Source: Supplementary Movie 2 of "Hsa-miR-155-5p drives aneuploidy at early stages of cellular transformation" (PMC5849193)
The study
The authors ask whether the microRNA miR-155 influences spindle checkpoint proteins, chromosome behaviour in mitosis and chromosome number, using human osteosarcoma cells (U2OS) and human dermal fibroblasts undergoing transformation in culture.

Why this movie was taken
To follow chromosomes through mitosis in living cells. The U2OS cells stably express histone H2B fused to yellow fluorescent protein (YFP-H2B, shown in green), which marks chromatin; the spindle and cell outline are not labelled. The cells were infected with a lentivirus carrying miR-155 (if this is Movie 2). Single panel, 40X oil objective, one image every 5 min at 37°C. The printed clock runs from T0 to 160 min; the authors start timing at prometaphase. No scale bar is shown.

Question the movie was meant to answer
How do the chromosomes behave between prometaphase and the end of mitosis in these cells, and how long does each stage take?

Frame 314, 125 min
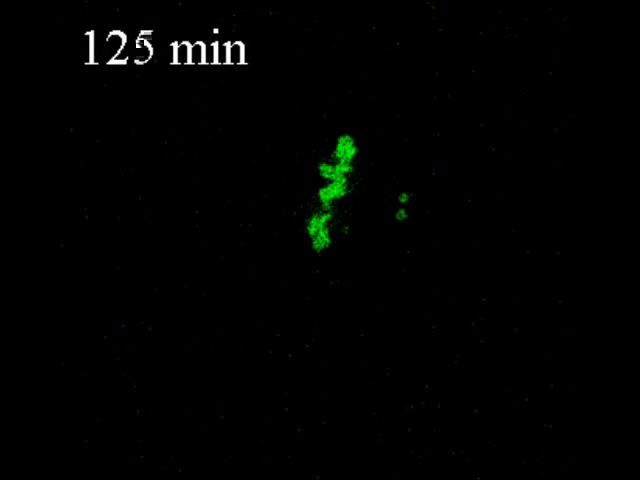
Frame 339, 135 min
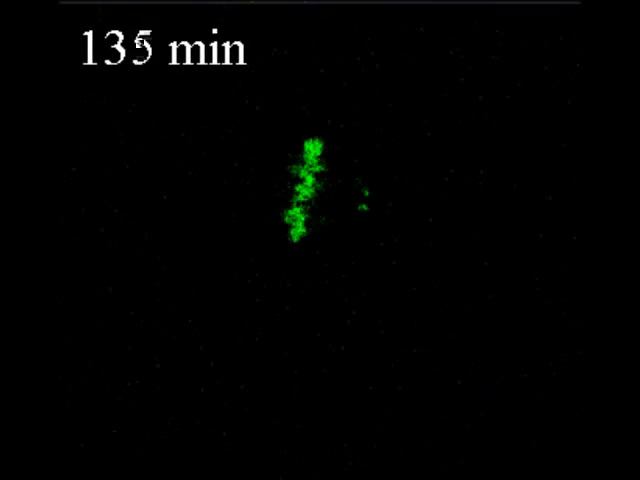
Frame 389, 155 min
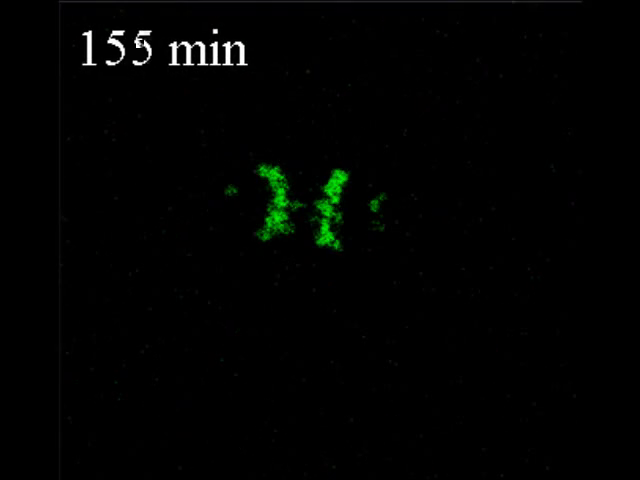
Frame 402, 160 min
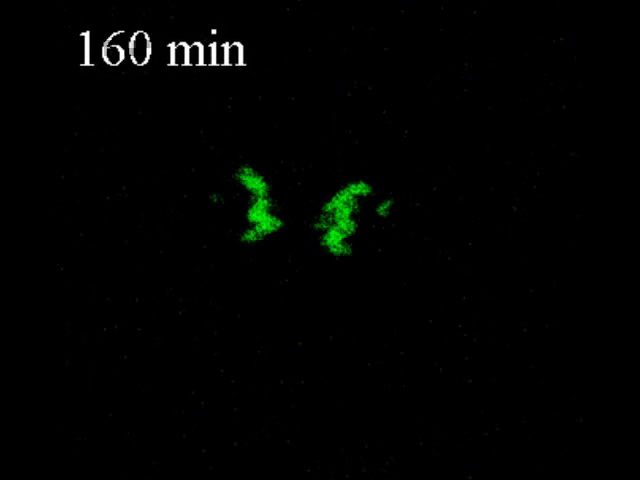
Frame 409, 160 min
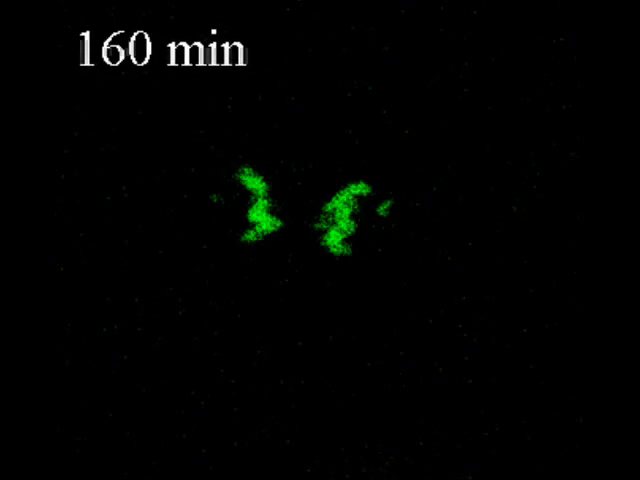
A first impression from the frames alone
Anaphase begins with small chromatin-like bodies still outside the plate after a hold of about 145 min. Seen: two small bodies lie well off one flank at 125-140 min. One is clear at 145-150 min. When the sisters part at 155 min, a piece lies beyond each set, and by 160 min one is a compact rod. Established: an unattached kinetochore normally keeps Mad2/BubR1 inhibition of APC/C-Cdc20 active, although the signal can be outlasted or satisfied by faulty attachments. Inference: the cell combines a long hold with release despite stragglers. A graded, leaky checkpoint or incorrectly attached polar chromosomes would fit this better than simple checkpoint loss. Acentric fragments would be invisible to the checkpoint and would make the release normal. One cell of unconfirmed condition cannot implicate miR-155.

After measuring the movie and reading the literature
Cell divides late, leaving chromatin pieces behind
One human cancer cell making extra miR-155 waited almost two and a half hours and then pulled its chromosomes apart although small DNA pieces still lay well off to one side, a known kind of division error that the paper's own figure already shows.

What cannot be tested comes first. Only histone is labelled, in one miR-155 cell, every 5 min. Whether the bodies carry centromeres or a checkpoint signal, or sit at spindle poles, is unknown.

The first reader's observation is real in that one cell (1 of 1). In 6 of 6 images from 125 to 150 min, chromatin lies well to the right of the plate, holding 3.5-5.2% of the plate's signal, far above sham boxes. It appears as two bodies, then one two-lobed body, and finally a rod. The images are independent. Sister separation is already visible at 150 min, so anaphase begins between 145 and 150 min. At 155 and 160 min a body lies beyond each sister set, at similar distances from the midpoint. In the control movie 0 of 2 cells show this (28 of 28 images before separation at 0.34% or less), although its background is clipped to black.

Several measurements weaken a simple story. Before separation the left flank is at background in 6 of 6 images; the left body appears only at 155 min and is faint. The right body's distance drifts from 74 to 53 px and out again. A similar body at 45-60 min is followed by 12 images without one in the box, apart from a rod nearer the plate at 70 min. The brightness step at 125 min suggests a focus change. Continuous residence at a pole is therefore not shown.

The condition is settled: Fig. 5C prints this cell as LV miR-155. I still favour unaligned chromosomes outlasting the delay, at about 65%. Fixed miR-155 cells have arrowed polar chromosomes (Fig. 3A), and other miR-155 cells have reduced kinetochore BUB1, CENP-F and ZW10 (Fig. 4). Acentric fragments and cohesion fatigue remain open. The long hold argues against complete checkpoint loss; leak, exhaustion and faulty attachment are not distinguished. So the reader's interpretation is only partly supported.

The paper reports misalignment, long delay and exit with lagging chromatids, and says the checkpoint 'likely fails to reduce aneuploidy'. It does not describe these bodies, though its figure shows them. The nearest outside work already demonstrates the event with markers: misaligned, ensheathed chromosomes delay RPE-1 cells through Mad2 until the checkpoint is extinguished and anaphase proceeds (PMC9066052). Fly cenp-meta mutants do likewise with Mad2 and BubR1 still on polar kinetochores (PMC4058087).

The finding is correct but ordinary. One cell cannot implicate miR-155. Z-stacks with centromere and Mad2 markers in many control and miR-155 cells would be needed.

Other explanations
1. Acentric or broken fragments that the checkpoint cannot see (about 15%). For: small, few, one-sided. Against: final rod shape, bodies beyond both sets, fixed cell in Fig. 3A. Test needed: centromere marker; cannot be run.
2. Chromatids pulled out by cohesion fatigue during the delay (about 12%). For: two bodies first seen at 125 min after none in the box at 65-120 min; scattering reported 44-360 min after nuclear envelope breakdown (PMC3149067). Against: a similar body already at 45-60 min; the main plate divided in an orderly way.
3. Debris or chromatin outside the cell (about 5%). Against: stays with the cell through image shifts of up to 29 px and changes shape. No cell outline, so not excluded.
4. Noise, compression or repeated frames (under 2%): rejected by sham boxes and correlations.
5. Complete checkpoint loss from the start: disfavoured by the 145-150 min hold; the paper's control mean is 68 min.

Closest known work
PMC5849193 (source, opened): same cell in Fig. 5C and the general claim of misalignment, delay and exit.
PMC9066052 (opened; nearest outside paper): RPE-1 cells with ensheathed misaligned chromosomes; median NEB-to-anaphase 66 min against 27 min; Mad2-positive; checkpoint 'ultimately' extinguished without congression, then anaphase and missegregation (16 of 72 tracked cells with misaligned chromosomes). Same kind of event with markers; differs in cell line and cause (CENP-E inhibitor washout).
PMC4058087 (opened): fly cenp-meta mutants start anaphase late with Mad2/BubR1 still on polar chromosomes and slow cyclin B loss.
PMC3149067 (opened): cohesion fatigue; also 35% of CENP-E-inhibited cells delayed and then entered anaphase. Source of rival 2.
PMC6359495 (opened): late-aligning chromosomes missegregate, but after reaching the plate.
PMC6520824 (opened): same group's follow-up; passages read describe fixed metaphases only.
PMC8769543 (abstract only): patients' BUB1-mutant cells with prolonged mitosis and a functional checkpoint.
Left as new: only the unmarked detail in one cell that the printed example has off-plate bodies persisting into a clear anaphase.

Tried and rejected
Noise or compression; repeated images (after a failed script); saturation; onset at 155 min (it is 145-150); control identity (Fig. 5C). Withdrawn on rechecking: that the bodies hold a fixed polar position, and that pieces lay on both sides before separation (left flank at background in 6 of 6 images). Estimating chromosome number from signal was rejected because scaling and focus are unknown. Whether the 45-60 and 125 min bodies are the same could not be decided. Searches: checks.

